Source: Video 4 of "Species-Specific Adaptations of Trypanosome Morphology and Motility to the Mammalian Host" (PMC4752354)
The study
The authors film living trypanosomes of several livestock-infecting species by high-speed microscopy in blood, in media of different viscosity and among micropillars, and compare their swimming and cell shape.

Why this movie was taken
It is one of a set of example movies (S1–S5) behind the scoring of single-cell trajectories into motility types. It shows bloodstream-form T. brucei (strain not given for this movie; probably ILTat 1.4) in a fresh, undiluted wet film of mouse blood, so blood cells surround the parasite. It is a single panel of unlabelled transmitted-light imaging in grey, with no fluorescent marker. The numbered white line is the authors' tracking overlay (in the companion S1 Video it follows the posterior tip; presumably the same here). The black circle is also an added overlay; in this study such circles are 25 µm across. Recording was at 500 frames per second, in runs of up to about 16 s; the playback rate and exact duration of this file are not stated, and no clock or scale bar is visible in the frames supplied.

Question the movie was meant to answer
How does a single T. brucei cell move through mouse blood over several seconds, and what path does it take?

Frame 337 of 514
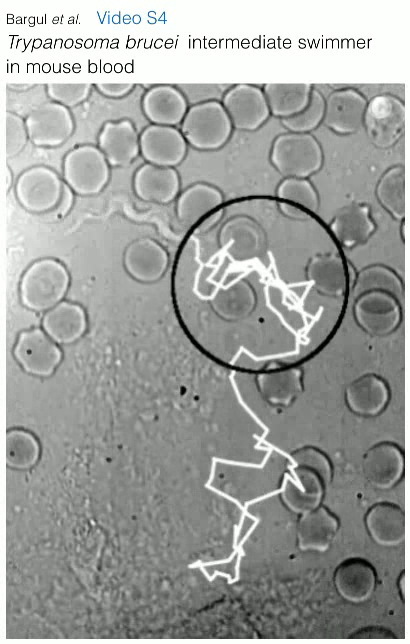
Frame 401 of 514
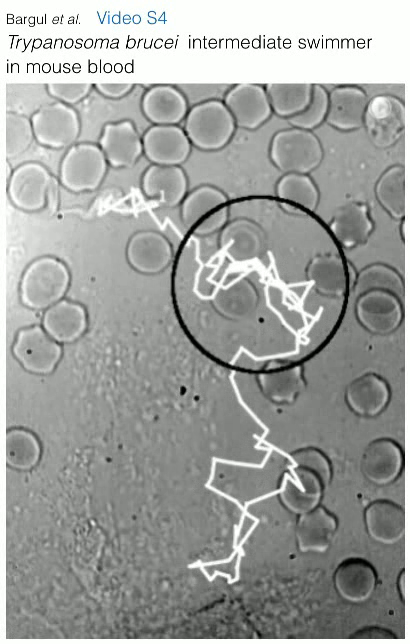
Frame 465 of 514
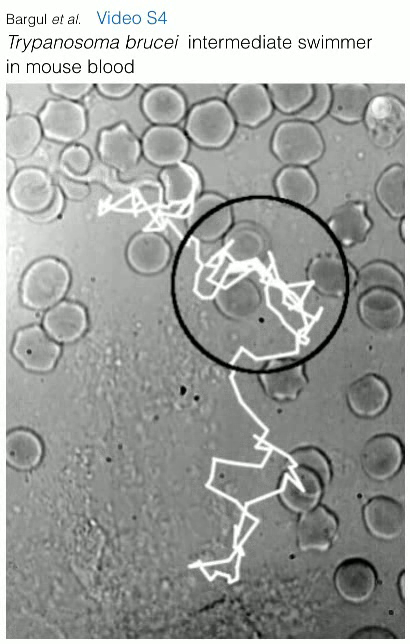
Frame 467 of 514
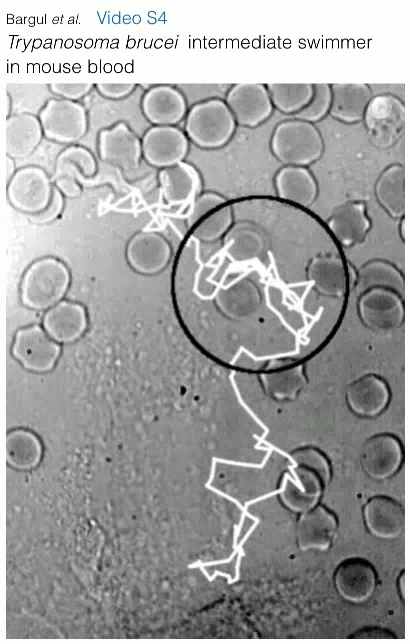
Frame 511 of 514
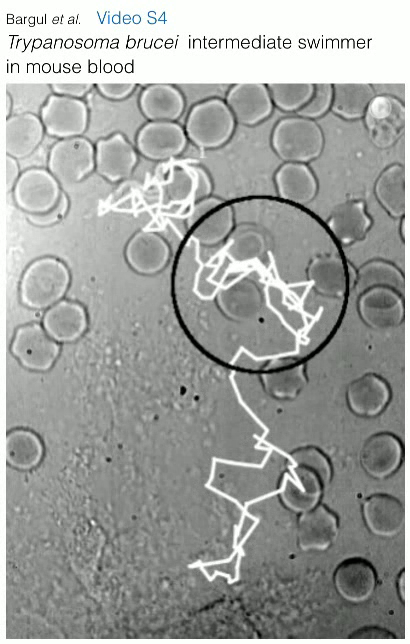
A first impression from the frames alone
A swimming trypanosome folds an erythrocyte into a C and then two lobes, and the cell reopens. Seen: as the thin anterior drives in, the oval cell becomes a hook and then two lobes joined by a narrow waist (465–467). It is one broad cell again by 496, with no visible lysis. Established: erythrocytes are soft discs on an elastic spectrin skeleton, but the earlier report cited in the notes said trypanosomes displace erythrocytes without deforming them. Inference: in a thin film, where cells cannot simply be pushed away, the flagellum can bend them strongly and reversibly. Erythrocytes could then serve as force sensors, and blood as a deformable rather than rigid obstacle field. The two lobes might also be partly a tilt in depth.

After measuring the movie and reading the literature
Swimming trypanosome sharply and reversibly folds red cells
In one film, a blood parasite pushing its whip-like front end into red blood cells notched five of about sixteen that it touched, folding one almost in two, and all five opened again into broad discs once it moved away.

What could not be tested comes first: depth, force, membrane integrity and film thickness. The statements about shape are seen; the mechanics are inferred.

African trypanosomes swim flagellum first among red blood cells. The first reader noticed one T. brucei folding an erythrocyte, and the pixels bear this out. Until frame 439 the target is one nearly round cell. When the thin anterior reaches its rim, the rim is driven inward: a C at 450, a deep slit at 454, two joined lobes at 465-467, a half-moon at 478, one broad cell by 496. Traced by hand, solidity falls from 1.00 to 0.78, perimeter rises from 21.9 to 29.6 um, and area falls from 37 to 26 and then 16 um2 before returning to 33. Recovery is therefore incomplete, with a 2 um shift and an angular edge.

How often? I followed the parasite through the whole movie. Of about 16 erythrocytes met, 5 were clearly notched, 4 only flattened or creased, and 7 showed no clear bend. All five notched cells were broad discs when next seen clear. Only the target went to two lobes. Two of the five had open space beside them, which counts against the idea that neighbours must block escape. Elsewhere, a T. evansi notches two erythrocytes in S3 and a T. brucei dents one in S11. S1 shows only creases; sampled frames of S5 show none.

A rigid disc turning on edge cannot give a notched outline, so tilt alone fails, though it probably adds to the small area at 478. Two separate cells is unlikely given one outline before and after. Elastic bending by the flagellum is the best reading, about 85% likely.

The source passages and five figures read do not report it. The nearest opened paper, Heddergott et al. 2012, says erythrocytes are displaced but cannot be deformed and draws a force limit from that. An optical-trap paper, however, says Rodriguez et al. 2009 had already analysed erythrocyte deformation by the flagellum; I could not open that one. Deformation as such is therefore not new. What is left is a counted, reversible example that conflicts with a published negative.

A textbook estimate suggests a few pN could bend so thin a disc, within the trap range, but this ignores shear and drag. Imaging dyed normal and stiffened erythrocytes in three dimensions, in films of known thickness, would settle it.

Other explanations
1. Tilt or edge-on turn of an undeformed disc: ~8% as sole cause. For: area -57% at 478. Against: a rigid convex disc cannot project as a notched outline (450, 454, 467; also 241, 255-258, 310-314). Probably contributes at 469-482.
2. Two overlapping cells pulled apart: ~3%. For: at 464 the upper lobe looks like a closed ring. Against: one outline before and after; lobes joined at 450 and 465-467.
3. Optical overlay of the parasite on an unbent cell: ~4% for the target. For: internal lines at 442-448, creases in S1 and at 212-219. Against: the outer outline is notched. It may account for some of the four 'creased or flattened' contacts, which I do not count as bends.
4. Erythrocytes softened or reshaped in an ageing wet film: a modifier; spiky cells are common in S4, S3 and S11. Not tested; limits extension to circulating blood.
5. Adhesion or pulling: minor; no tether seen and cells reopen when the parasite leaves.

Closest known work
Nearest opened: PMC3499580 (Heddergott 2012). Same species, freshly drawn mouse blood and a 40 um channel. Says erythrocytes are displaced but 'cannot be deformed by the parasite' and uses this to keep flagellar force well below 100 pN. Opposite observation.
PMC4180810 (opened): trap-measured tip force <10 pN; states it is nearly two orders below estimates 'generated by analysing the deformation of red blood cells by trypanosome flagellum' (Rodriguez 2009). So deformation, and its use as a force gauge, was already in print.
PMC2780783 (Rodriguez 2009): tried, not available; whether it shows a full fold or recovery is unchecked.
PMC4884851 (opened): fixed SEM of T. vivax on sheep erythrocytes with deformed cells; not live.
PMC6759355 (opened): fish trypanosomes anchored among erythrocytes; no folding in passages read.
PMC12136433, PMC6187515 (opened): nothing on erythrocyte bending in passages returned.
Left as new: a counted live example (5 of ~16 notched, 5 of 5 reopening, 1 two-lobe fold) that conflicts with the 2012 negative.

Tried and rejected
'Routinely folds erythrocytes by nearly their full width': withdrawn; only 1 of ~16 contacts gave two lobes and 7 showed no clear bend. Sideways crowding as a necessary cause: weakened by two notched cells with free space. Fixed-mask texture as a shape measure: rejected, flagellum and moving outlines contribute. The lone control erythrocyte is valid only during the event; it was notched earlier. Fixed spot as a membrane marker: rejected. Duplicate frames as cause: none within the fold. Fold duration: not claimed; playback rate unstated. Searches 11-13, 21, 32, 33, 39 found no other live-film report of folding.

